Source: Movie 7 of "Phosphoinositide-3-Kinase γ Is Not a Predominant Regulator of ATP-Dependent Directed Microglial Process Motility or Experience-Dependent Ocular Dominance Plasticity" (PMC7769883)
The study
The authors image microglia in mouse visual cortex, in acute slices and in living mice, and test what the ATP/ADP receptor P2Y12 and the lipid kinase PI3Kγ do in microglial behaviour and in visual cortex plasticity.

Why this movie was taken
It compares genotypes after a focal laser injury in acute cortical slices. All mice carry Cx3cr1-EGFP/+, so microglia are green. The groups are control, P2Y12 knock-out and PI3Kγ knock-out. The file opens with a frame labelled "Control" at 00:00 and closes with one labelled "PI3Kg KO" at 30:00, so the genotypes seem to be shown one after another, with the clock restarting; the order of the middle part is inferred. The bright round feature in the centre is the autofluorescent core made by the laser, not a cell. Each frame is a maximum projection of a two-photon z-stack (20 µm of tissue), one per 2 min for 30 min; video frames may be repeated. Scale bar 20 µm.

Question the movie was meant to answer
How do microglia behave after a focal laser injury in each genotype, and do the genotypes differ?

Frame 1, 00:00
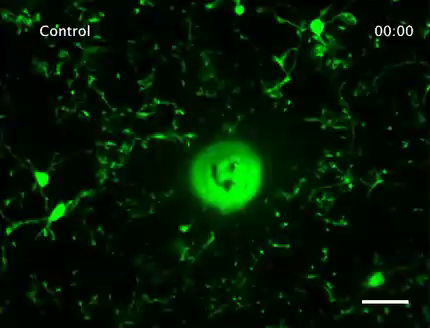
Microglia, the brain's resident immune cells, tile the visual cortex, each with a small soma that usually stays put and branched processes that continually sample the tissue around it. EGFP driven from the Cx3cr1 locus fills their cytoplasm, so it reports cell shape rather than signalling; neurons, astrocytes and vessels are present but unlabelled. In other work, damaged cells leak ATP, which is partly broken down to ADP, and astrocytes may amplify the signal. Microglia sense the nucleotide gradient through Gi-coupled P2Y12 and steer their processes up it by remodelling actin. PI3Kγ, a kinase that Gβγ can activate, is a plausible link between receptor and cytoskeleton. Removing each protein tests whether the response needs it.

Here, in the control slice, the injury has been made but the microglia have not yet converged on it. Several somata lie far from the roughly 30 µm autofluorescent core, some with branches still attached, while many process pieces, probably arbors cut off by the limited imaging depth, are scattered in varied directions. Few processes lie beside the core, and no ring encloses it, although one branch already ends near its edge. A nucleotide gradient has probably begun to form, but nothing labelled here shows it.

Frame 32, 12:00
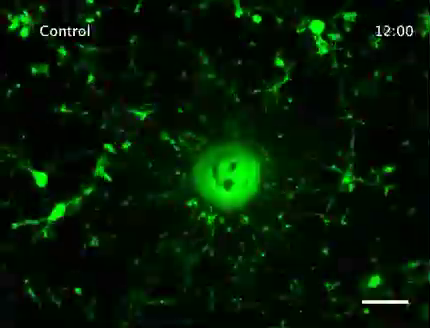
The control microglia are sending processes to the injury while their cell bodies stay put, so the response is arm extension, not migration. A process below the core already reaches toward it by 02:00, and by 10:00 to 12:00 several thickened tips cluster just outside its lower edge, where few lay at the start. On the upper right, a loose front of fine tips sweeps inward together, from about 18 µm off the core at 04:00 to about 6 µm at 10:00, or roughly 2 µm per minute. Many arms advancing side by side suits motile tips steering up a shared nucleotide gradient, probably through P2Y12-driven actin assembly at the tip, though neither is labelled here.

Convergence is still uneven: a few process pieces lie at the upper left, the tissue directly left holds few tips, and no ring has closed. The nearest arbors, or those best oriented within the imaged depth, may simply arrive first. Farther out, the fine branches abruptly look sparser and blunter, but the loss happens within the single 08:00 image, so it is an image-quality effect and no evidence that microglia withdraw arms elsewhere.

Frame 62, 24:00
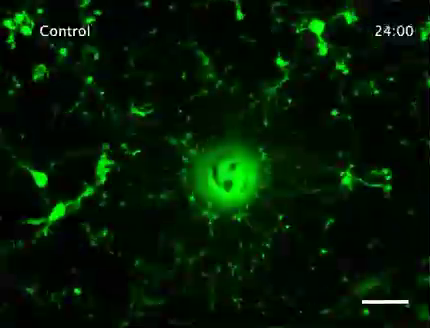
The control microglia are now approaching the injury from several sides, and their tips form a loose, broken ring. Tips already stood below the core and along its upper-right margin at 12:00; by 20:00 to 24:00 fine tips also dot the upper-left and left margins, while the top stays sparse. Below the core, thin process segments point roughly inward, and a branch above and to the right now reaches about 3 µm further toward it. This later arrival supports a signal spreading in all directions, with arbors responding at different times according to distance or orientation.

The clear somata at left and upper right hold their positions, so the response still relies on extended arms. The left cell's injury-facing branch remains thick and reshapes its end without crossing the gap. The right-hand cell keeps branches facing away, so arbors are not simply redirected wholesale; its long side branch seems to vanish, but it does so within the 18:00 image, so that is not a retraction. The lower-right soma dims steadily after 16:00, to well under half its brightness by 24:00, probably because it slides out of the imaged depth.

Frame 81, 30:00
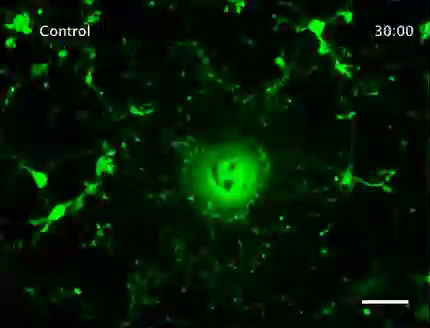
The control microglia are finishing the 30 minutes by filling out a partial barrier at the injury. The upper-right and right margins gain the most tips, clearly so by 26:00, and are now more fully lined. Along the lower margin, tips that were already in place join into a nearly continuous fine arc; this look arrives within the 28:00 image, so the arc may have formed earlier. The top and left remain patchy, so enclosure is partial. The lower tips gain little ground inward, which suggests that they stop at the damaged zone; in other work, such tips meet and wall off the lesion.

Arbors at upper left and above the core show longer beaded processes angled toward the injury, probably late recruits. They lengthen gradually between 24:00 and 28:00, which favours growth, though recovered image detail may account for part of it. The thin upright process on the right-hand cell is back by 26:00, as expected if only image detail had hidden it. The clear somata still have not moved, and the left cell's thick branch still does not cross the gap.

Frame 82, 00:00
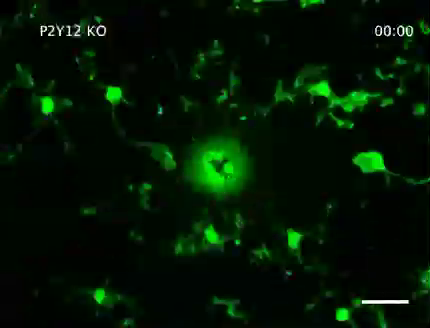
The clip restarts in a different slice, so differences from the control's last frame are not changes over time. These microglia lack P2Y12, but injured cells should still release ATP and ADP, so the test is whether microglia can steer toward that signal without this receptor. In other work, P2Y12 loss or blockade reduces or delays the early process response [PMC4786684], while other purinergic receptors remain.

At this starting point, the knock-out microglia have not enclosed the core. Somata sit around it, one only about 20 µm below its edge, so a weak response could not be blamed simply on a lack of nearby cells. The core itself is smaller than the control's, about 22 against 29 µm, so it may have released less nucleotide. A thick, blunt process already ends several micrometres from the left edge, apparently joined by a thin strand to an upper-left soma; its position at time zero is not evidence of attraction. Many arbors look short and coarse, but imaging depth, slice condition or image quality could explain that as well as genotype.

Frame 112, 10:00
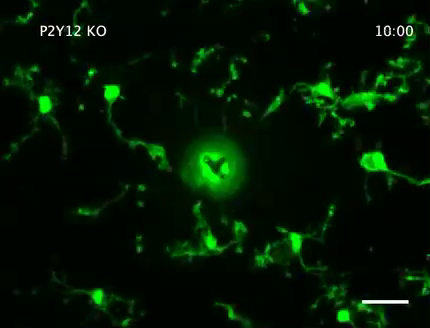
Without P2Y12, the microglia stay motile but are barely converging on the injury. The blunt process at the left edge gains no ground over 10 minutes, and the right-hand cell still sends no arm across the empty tissue facing the core. By 10:00 to 12:00, control tips had already clustered below their lesion. The main exception is the closest cell, just below the core: its upright branch gains a few micrometres between 06:00 and 10:00, ending just outside the lower edge. Another receptor, a very steep local signal or ordinary surveillance could explain that.

The upper-right arbors keep reshaping, and a spindle-shaped process there points toward the injury without advancing its tip. The defect therefore looks like one of steering rather than movement; in other work, surveillance continues without P2Y12. Fine branches become clear even on distant cells by 06:00, so the coarse arbors noted at time zero were probably largely an image-quality effect.

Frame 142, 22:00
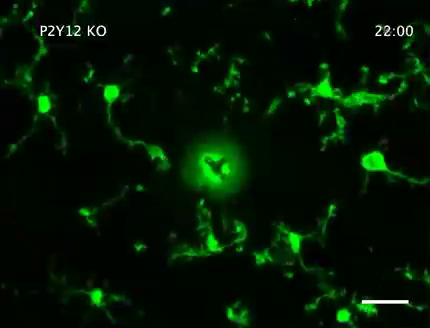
Without P2Y12, the microglia keep remodelling their arms but still fail to gather them at the injury. By 22:00 no ring has formed, whereas by 20:00 to 24:00 the control's tips dotted most sides of its lesion. The left blunt process and the closest cell's upright branch still end just outside the core. Those two may simply have stopped at the damaged zone; the stronger sign of failed recruitment is that almost no new tips join them, and the tissue to the right stays empty.

Motility clearly persists. The upper-right cell reorganises fine side branches into a thicker arm, whose tip comes about 4 µm nearer the injury by 16:00, then slows while still more than 30 µm from the core. The spindle-shaped process, briefly linked to that cell at 12:00 to 14:00, shortens instead of advancing. A distant process below curls into a loop. This mixture fits surveillance without effective steering, so remaining purinergic receptors probably compensate little by this time, although one slice cannot establish that.

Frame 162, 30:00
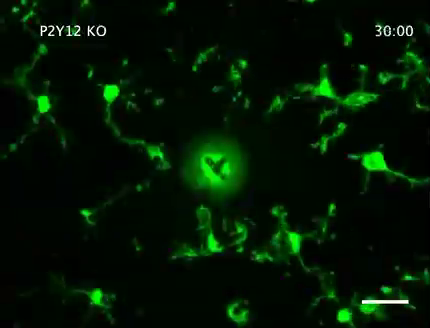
Without P2Y12, the microglia end the 30 minutes with no barrier around the injury, whereas the control's tips had by then lined much of their lesion. The left blunt process still holds its place, and the closest cell's upright branch rounds into a loop and draws back about 2 µm, so even the nearest arms are not building an enclosure.

A few late extensions do face the lesion. The lower-right cell raises a process about 7 µm, mostly between 22:00 and 24:00, which ends in a bulb by 28:00. The upper-right cell's arm thins behind its free end, yet that end comes about 4 µm nearer after 24:00. The right-hand cell puts out a stub toward the core that is seen at 26:00, faint at 28:00 and back at 30:00. All three stop about 20 µm or more short. They could be a weak, delayed response through other purinergic receptors, but ordinary surveillance remains possible: the spindle-shaped process branches without advancing, and the distant loop becomes a fuller ring, perhaps wrapping something unlabelled. Continued remodelling argues against a general loss of motility and supports a steering defect.

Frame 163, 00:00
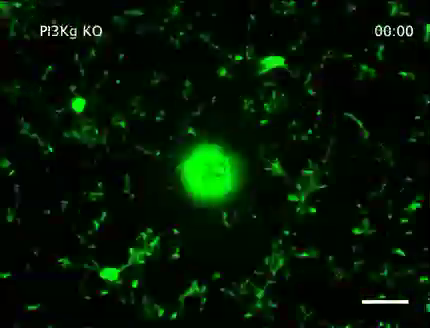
The clip moves to a third slice, so none of the differences from the P2Y12 knock-out's last frame are changes over time. These microglia lack PI3Kγ but should still have P2Y12, so they can probably detect ATP and ADP. The test is whether they need PI3Kγ to turn that signal into steering. Activated by Gβγ, this kinase makes PIP3, a membrane lipid that can bias actin assembly toward one side of a cell. If it is essential, these cells should fail as the P2Y12 knock-outs did; if other PI3K isoforms or pathways suffice, tips should converge as in control.

At this starting point, the microglia have not enclosed the core. The clear somata lie roughly 40 µm or more from its edge, but many fine process pieces surround it, with only a few close by. The lower-left cell already points a thick, tufted branch toward the injury; that orientation may predate it.

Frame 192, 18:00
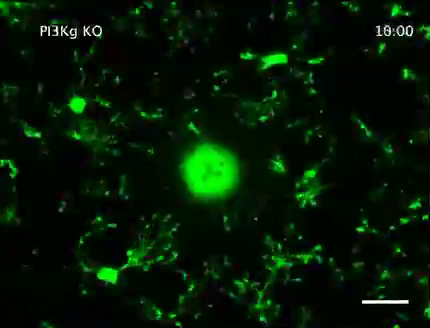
Without PI3Kγ, the microglia reshape their arms but assemble no barrier around the injury by 10:00 on the frame's own clock. By 10:00 to 12:00, control tips had already clustered below their lesion. Here the tissue bordering the core stays nearly empty, resembling the P2Y12 knock-out.

The lower-left cell responds most: its tufted branch opens into a fan of fine tips, whose leading edge lies about 18 µm from the core at 06:00 and about 13 µm at 10:00. Sharper detail after 02:00 may exaggerate the early opening, but the later advance comes without such a change. The cell also raises a curved branch on its other side, so attraction is likely rather than certain. A small process above the core lengthens slightly, while the star-shaped one to the right stays put and the tangle behind it compacts instead of advancing.

Sensing through P2Y12 is probably intact. One approaching arm among many that do not approach could mean weak PIP3-dependent steering in most arms, or simply slower recruitment.

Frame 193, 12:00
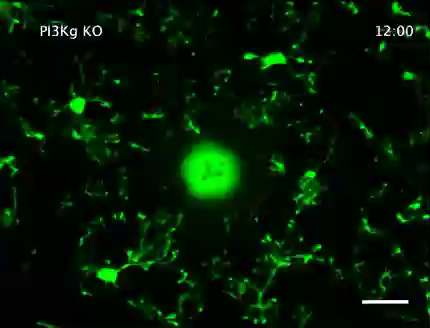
Without PI3Kγ, the microglia keep reshaping their fine branches over these two minutes (10:00 to 12:00 on the frame's own clock), yet they still gather almost no tips at the injury. Control tips had clustered below their lesion by this time, whereas here the bordering tissue stays nearly empty.

The lower-left cell's fan resolves into longer, thinner upright branches, and the one nearest the core now ends roughly 9 µm from its edge, about 3 µm closer. That continues the fan's steady approach at more than 1 µm per minute, though finer detail sharpens across the field in the same step and could account for part of the gain. The process above the core shows a longer trailing strand, but its injury-facing tip does not advance. The star-shaped process and the clear somata hold their places.

One arm homes in while most others remodel without net approach, so actin machinery and steering both appear to work in this cell, and what is missing is wide recruitment. Less PIP3 at the leading side of most arms is a possible reason. A slow response is not excluded.

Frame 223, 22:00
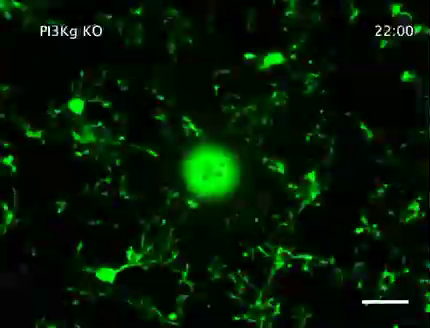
Without PI3Kγ, a few microglial arms are now reaching the injury, so the response looks delayed and sparse rather than absent. The lower-left cell's leading branch keeps advancing at about 1 µm per minute, closing a gap of about 9 µm at 12:00 to about 3 µm by 18:00. By 20:00 its tip is at the core's lower-left edge, where a bulbous end remains at 22:00, and a second branch runs beside it, so the cell is committing several arms. The fan behind them dims within the 20:00 image, which is an image-quality effect and does not show material draining into one arm. The processes to the left and right of the core gain a few micrometres, and the one above gains little.

These cells can orient toward damage, probably through P2Y12, with other PI3K isoforms or PI3K-independent pathways driving the slower recruitment. No ring has formed, whereas control tips dotted most sides by now; still, more arms approach than in the P2Y12 knock-out. The clear somata stay put, and the lower-right arbor remodels without net approach.

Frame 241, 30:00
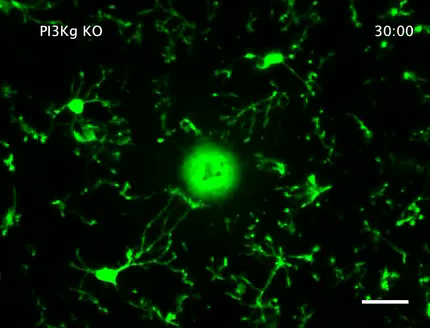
Without PI3Kγ, the microglia end the 30 minutes with a local barrier on one side of the injury, so recruitment is late and incomplete rather than absent. The lower-left cell now holds several long, thin branches across the gap while its soma stays put, so several branches advanced together. Their tips spread into a band about 15 µm long on the core's lower-left margin, first outlined by 26:00.

Elsewhere, the process right of the core puts out fine tips about 3 µm further inward by 30:00, while the one above barely advances and curls into a small loop. The left process noted at 22:00 is gone by 26:00, withdrawn or out of depth. The branched arbor above and to the right appears within 28:00 as image detail returns, so it is not new growth.

This outcome falls between control and P2Y12 knock-out. PI3Kγ probably makes P2Y12-guided extension faster or more widespread, with other pathways partly substituting, although one slice per genotype cannot settle that.

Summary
Microglia keep their somata in place and survey cortex with motile processes. In other work, injured cells release ATP and ADP, which P2Y12 detects to steer processes, while surveillance itself does not need P2Y12 [PMC5783715]; PI3Kγ may link the receptor to actin. EGFP shows only cell shape, so this signalling is inferred.

In control, few processes lay beside the injury at 00:00. A front of tips swept in from the upper right at roughly 2 µm per minute between 04:00 and 10:00, and tips gathered below the core by 10:00–12:00. They dotted most sides by 20:00–24:00, and lined much of the lower and upper-right margins by 30:00, leaving gaps at the top and left. Without P2Y12, microglia kept reshaping their arbors, but almost no new tips joined the two arms already near the core, and no barrier formed by 30:00, although a few distant arms faced the lesion late. Without PI3Kγ, the bordering tissue stayed nearly empty until about 12:00. The lower-left cell's fan approached steadily from 06:00 at about 1 µm per minute, reached the core by 20:00 and spread its tips into a one-sided band by 26:00–30:00. Clear somata stayed put in all three slices, so the response was process extension, not migration.

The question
The movie answers partly. Control microglia surround much of the injury, P2Y12 knock-outs remodel without converging, and PI3Kγ knock-outs respond late and on one side. The clearest evidence is control at 00:00 against 10:00–12:00 and 30:00, P2Y12 knock-out at 22:00 and 30:00, and PI3Kγ knock-out at about 10:00, 20:00 and 30:00. The P2Y12 contrast is stronger. In the same study's movie from living mice, P2Y12 knock-out tips still have not closed on the lesion after about 60 minutes, whereas PI3Kγ knock-out tips ring theirs by about 30, so the PI3Kγ difference here could be slice variation. Each genotype is one slice, and the cores differ (about 29 µm in control, 25 µm in the PI3Kγ knock-out and 22 µm in the P2Y12 knock-out), so the control may have released most nucleotide. Microglial spacing and imaged depth also differ, and several abrupt changes in fine detail happen within one time point, so they are not biology. Replicates with matched lesions are needed.

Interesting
1. In the PI3Kγ knock-out, one cell sends several roughly parallel branches whose tips spread along the core by 30:00. Without PI3Kγ, tips may still find damage once a branch commits, leaving fewer cells recruited. The shape is clear; the explanation is a guess. Track every tip and count responding cells across many matched lesions, with and without inhibitors of other PI3K isoforms.

2. In the P2Y12 knock-out, a distant process curls into a fuller ring by 30:00. It could be wrapping a cell body, vessel or debris, or beginning engulfment, independently of P2Y12. I am fairly sure of the loop, unsure of its target. Label neurons, vessels and exposed phosphatidylserine.

3. The control cell to the left keeps a thick, injury-facing branch that never crosses the gap, while finer tips reach the core elsewhere. Microglia may differ in P2Y12 level or state, or local signal may be weaker. Confidence is low, because depth hides connections. Combine an extracellular ATP sensor with deeper stacks, then stain each cell for P2Y12.

